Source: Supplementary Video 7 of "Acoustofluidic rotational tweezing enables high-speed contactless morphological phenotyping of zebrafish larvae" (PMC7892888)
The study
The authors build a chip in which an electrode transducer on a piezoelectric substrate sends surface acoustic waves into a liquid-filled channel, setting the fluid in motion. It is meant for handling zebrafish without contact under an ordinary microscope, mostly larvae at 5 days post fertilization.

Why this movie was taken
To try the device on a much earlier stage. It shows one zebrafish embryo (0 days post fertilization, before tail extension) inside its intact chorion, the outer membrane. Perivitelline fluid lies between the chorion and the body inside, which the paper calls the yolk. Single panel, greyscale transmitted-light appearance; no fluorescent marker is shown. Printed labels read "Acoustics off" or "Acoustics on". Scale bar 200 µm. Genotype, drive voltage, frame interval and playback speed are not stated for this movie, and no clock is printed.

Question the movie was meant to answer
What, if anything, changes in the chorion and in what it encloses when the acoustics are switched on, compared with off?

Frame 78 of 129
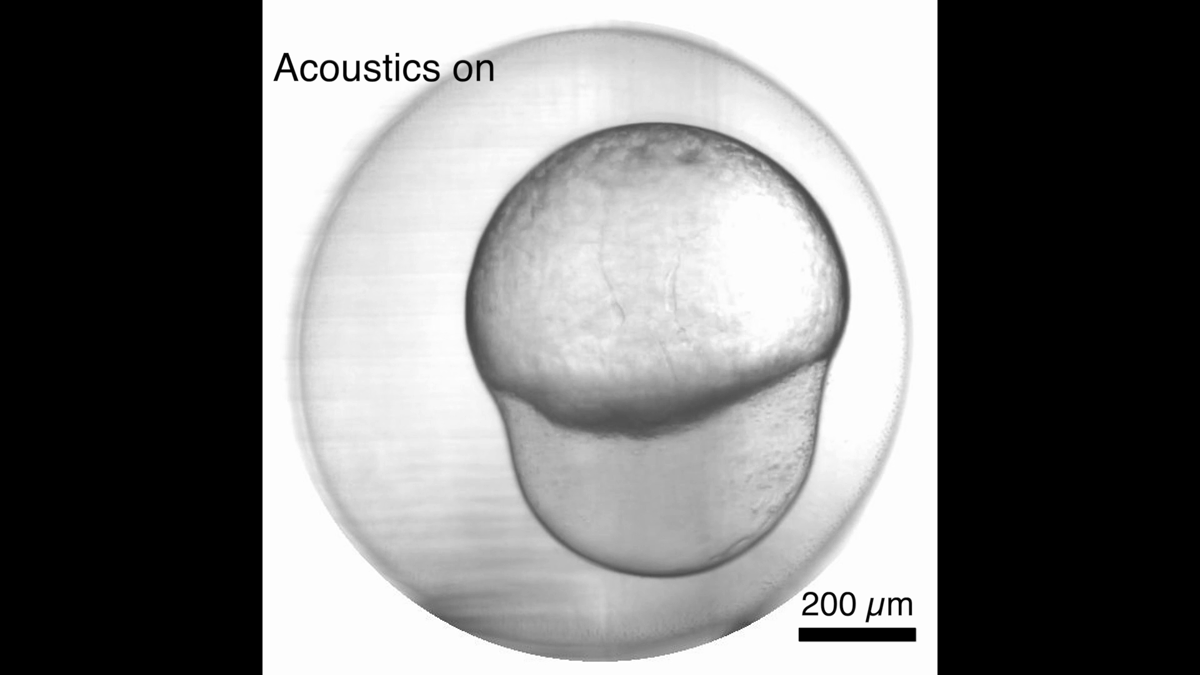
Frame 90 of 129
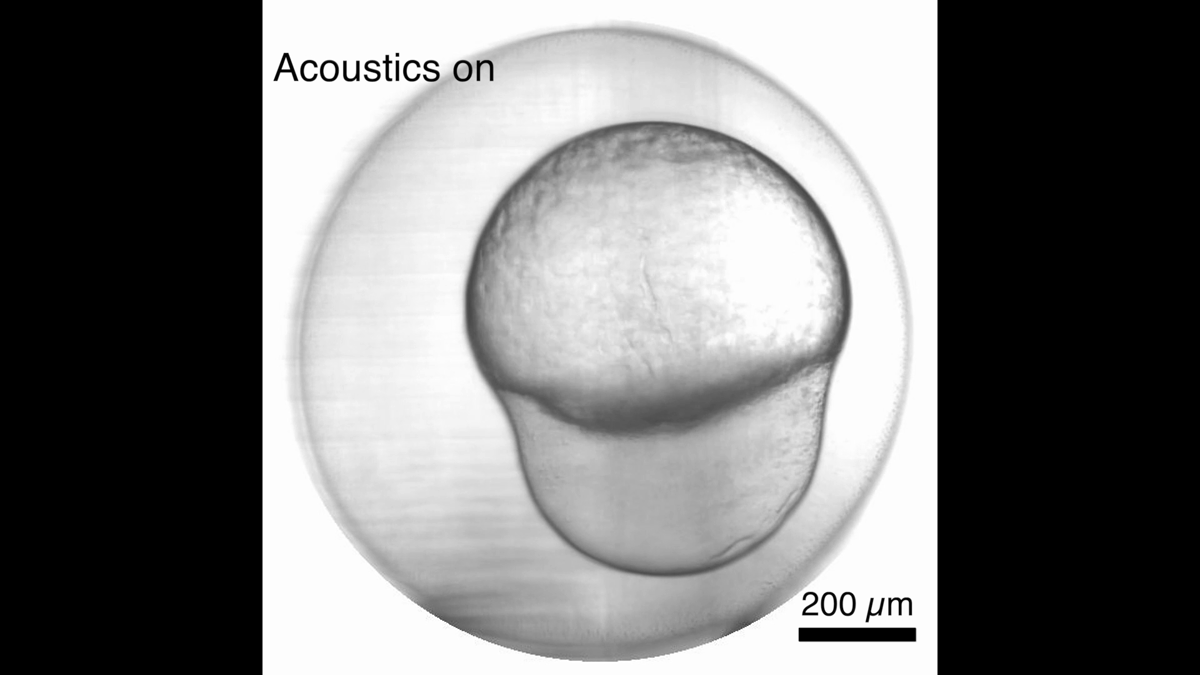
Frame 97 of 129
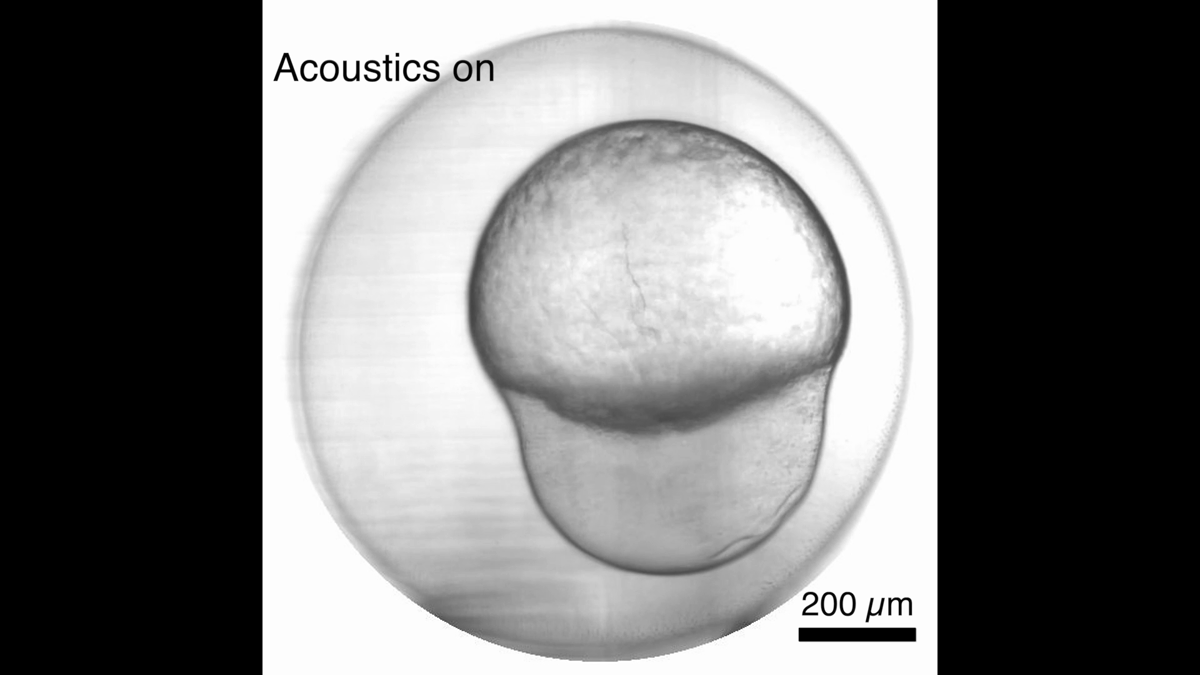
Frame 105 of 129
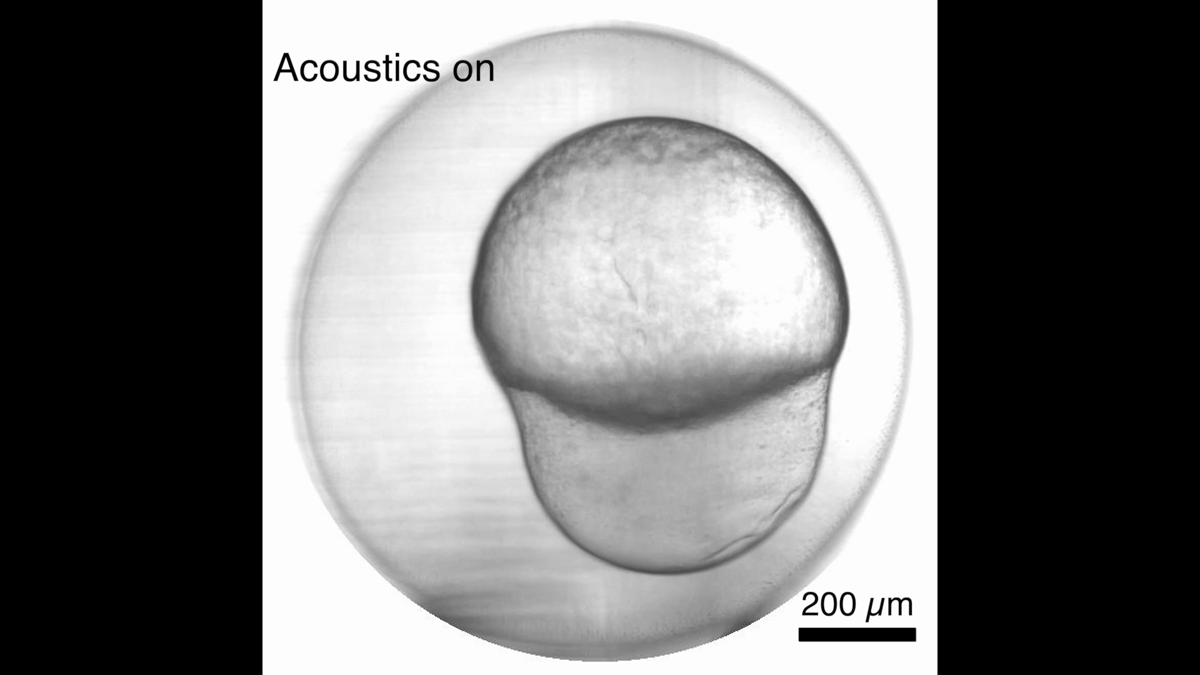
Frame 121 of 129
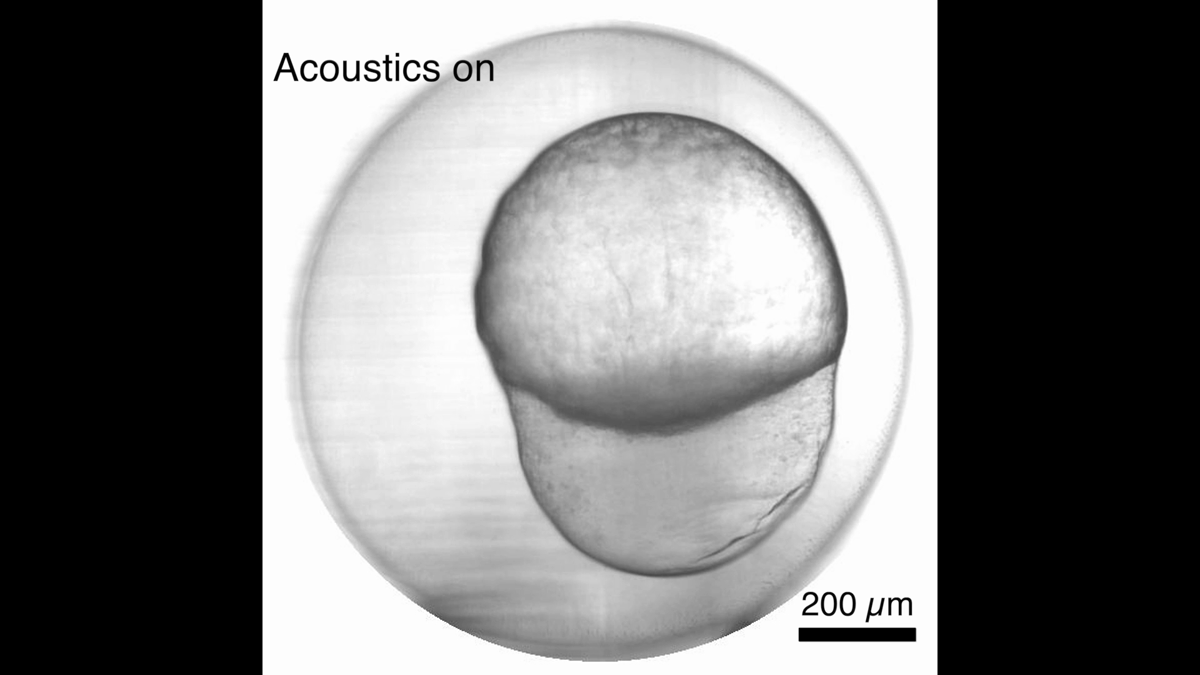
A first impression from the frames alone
A jagged line forms on the blastodisc and holds its place while the surface rolls past it. Seen: the cap outline is smooth and single through about frame 74. A second contour appears at 77-78, lengthens by 90-99, and is a dark, jagged line with a kinked cap outline and faint texture beside it by 114-129. By the earlier tracking, granules moved past while the line stayed within a few micrometres, over roughly a quarter turn of the body. Inference: a meridional furrow or bump should have been carried round. A line fixed relative to the observer suggests a wrinkle held by local stress (flow shear, or contact with something unseen), with cortex passing through it. Alternatives are a partial groove running around the pole, which a roll about the animal-vegetal axis would leave nearly in place; a cleavage or pseudocleavage furrow growing late, when the turn had slowed; or one bulge of the cap seen in front of another.

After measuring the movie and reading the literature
A rolling fish egg shows creases that stay put
In one movie of one just-fertilized zebrafish egg rolled by sound-driven flow inside its shell, a scalloped crease appears on one side of the cell and keeps its place for roughly a second while the granular surface slides past, and dents grow on the opposite edge of the yolk as the roll slows.

What cannot be tested comes first. This is one embryo in one movie (1 of 1), the 'Acoustics off' part is a single frozen picture, and there is no reversed drive, depth or membrane label. So neither the cause nor the reversibility of what follows is known.

The egg, given as about 0.2 hours old, is rolled about its animal-vegetal axis by streaming inside its chorion. The first reader saw a jagged line form on the cap and stay put while the surface moved. That is in the pixels. The lower right outline begins to split at frames 66-70, earlier than reported, forms two arcs by 77, and becomes a scalloped dark crease with a dented outline by 107-129. Three of five kink templates hold within about 5 µm in frames 84-120; two kinks repeated from frame 104 hold through 92-116, while 4 of 4 control patches of cortex do not. Granules meanwhile cross most of the cap, an inferred 100-110 degrees of roll. The edge of the cell moves some 25 µm outward past the line, and the roll slows by about 60%. Two dents deepen on the opposite yolk edge, from about 1 to 3 px.

Some measurements go the other way. Cortex beside the crease moves more slowly (0.75-1.75 px per frame) than a rigid roll predicts at frames 88-100; kink matches decay by frame 122; and the yolk dents would stay put equally if they were grooves running round the roll axis. Contact with the chorion, which I first favoured, is weakened: in the image plane the gap is about 80 µm at the crease and over 250 µm at the dents.

My reading is a crease held by a local stress, with cortex passing it (about 55%). The stress is untested: streaming shear, acoustic pressure, or squeezing out of plane. The main rival is a set of cortex-bound folds running round the axis (27%), then overlapping contours (12%). Cleavage is excluded by timing: the stills of Supplementary Fig. 8 suggest a crease life near one second.

The paper reports only rotation; its 1.0 s still shows the second contour unremarked. The nearest paper I opened describes drug-induced wrinkles of the same early surface, and sheared cells are known to keep a steady shape while the surface treads. What is left as new is a standing crease on a rolling fish egg, seen once. The next step is a repeat with true off periods, reversed drive and 3D membrane imaging.

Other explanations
(1) Folds fixed in the cortex that run round the roll axis and so stay nearly in place, growing or coming into view: ~27%. For: faint folds run roughly along the travel direction; it explains the left dents equally well; cortex beside the crease moves slowly. Against: the main crease slants across nearly horizontal granule paths, fine kinks persist at 0.85-0.97, and the same edge was smooth before frame ~60.
(2) One bulge seen in front of another, or a refracted double contour: ~12%. Fits the first smooth arcs at 70-90, when the outline moves out past a fixed contour; fits the late dented, kinked stage less well.
(3) Cleavage or pseudocleavage furrow: ~2%. Needs minutes (established knowledge); legend gives ~0.2 hpf; a meridional furrow would be carried round.
(4) Dirt, compression or splice artefact: ~4%. Background shifts <=0.3 px across difference spikes; the second contour is in the published 1.0 s still; nothing dark is at that place before the cap reaches it.

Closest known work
Nearest opened: PMC5498032: zebrafish 1-8 cell embryos get a wrinkled blastodisc membrane and actin cortex after myosin-1 inhibition. Same surface and stage range; but drug-induced, no flow or roll, no claim of standing in place.
PMC9576269 (opened): sheared cells hold a steady shape while the surface tank-treads. Same principle; but smooth ellipsoids, no creases.
PMC7284694 (opened): simulated capsule, fixed asymmetric shape with slowly treading membrane; mentions buckling only as removed by prestress.
PMC4559763 (opened by keyword): acoustic levitation of zebrafish embryos, development and mortality.
PMC7892888 (source, passages read): rotation only.
PMC10537415 (abstract only): electrorotation of zebrafish embryos.
LEFT AS NEW: a standing crease on a rolling fish egg, in one embryo, not found in the open papers searched.

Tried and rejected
First chorion circle fit failed (median residual 11.6 px; it caught the egg's edge); repeated with a narrower search, 4 px. Automatic outline on the right cap jumps to the crease after frame ~90, so unused. Simple row correlation was dominated by stationary texture; replaced by a temporally filtered version that recovers visible granule motion, correlations only 0.2-0.6. Contact with the chorion as favoured cause: withdrawn after a check. Left dents as independent proof of a standing pattern: withdrawn, since a groove round the axis would look the same. Cleavage rejected on timing. Off-period control unusable. Link to acoustic wavelength not testable.

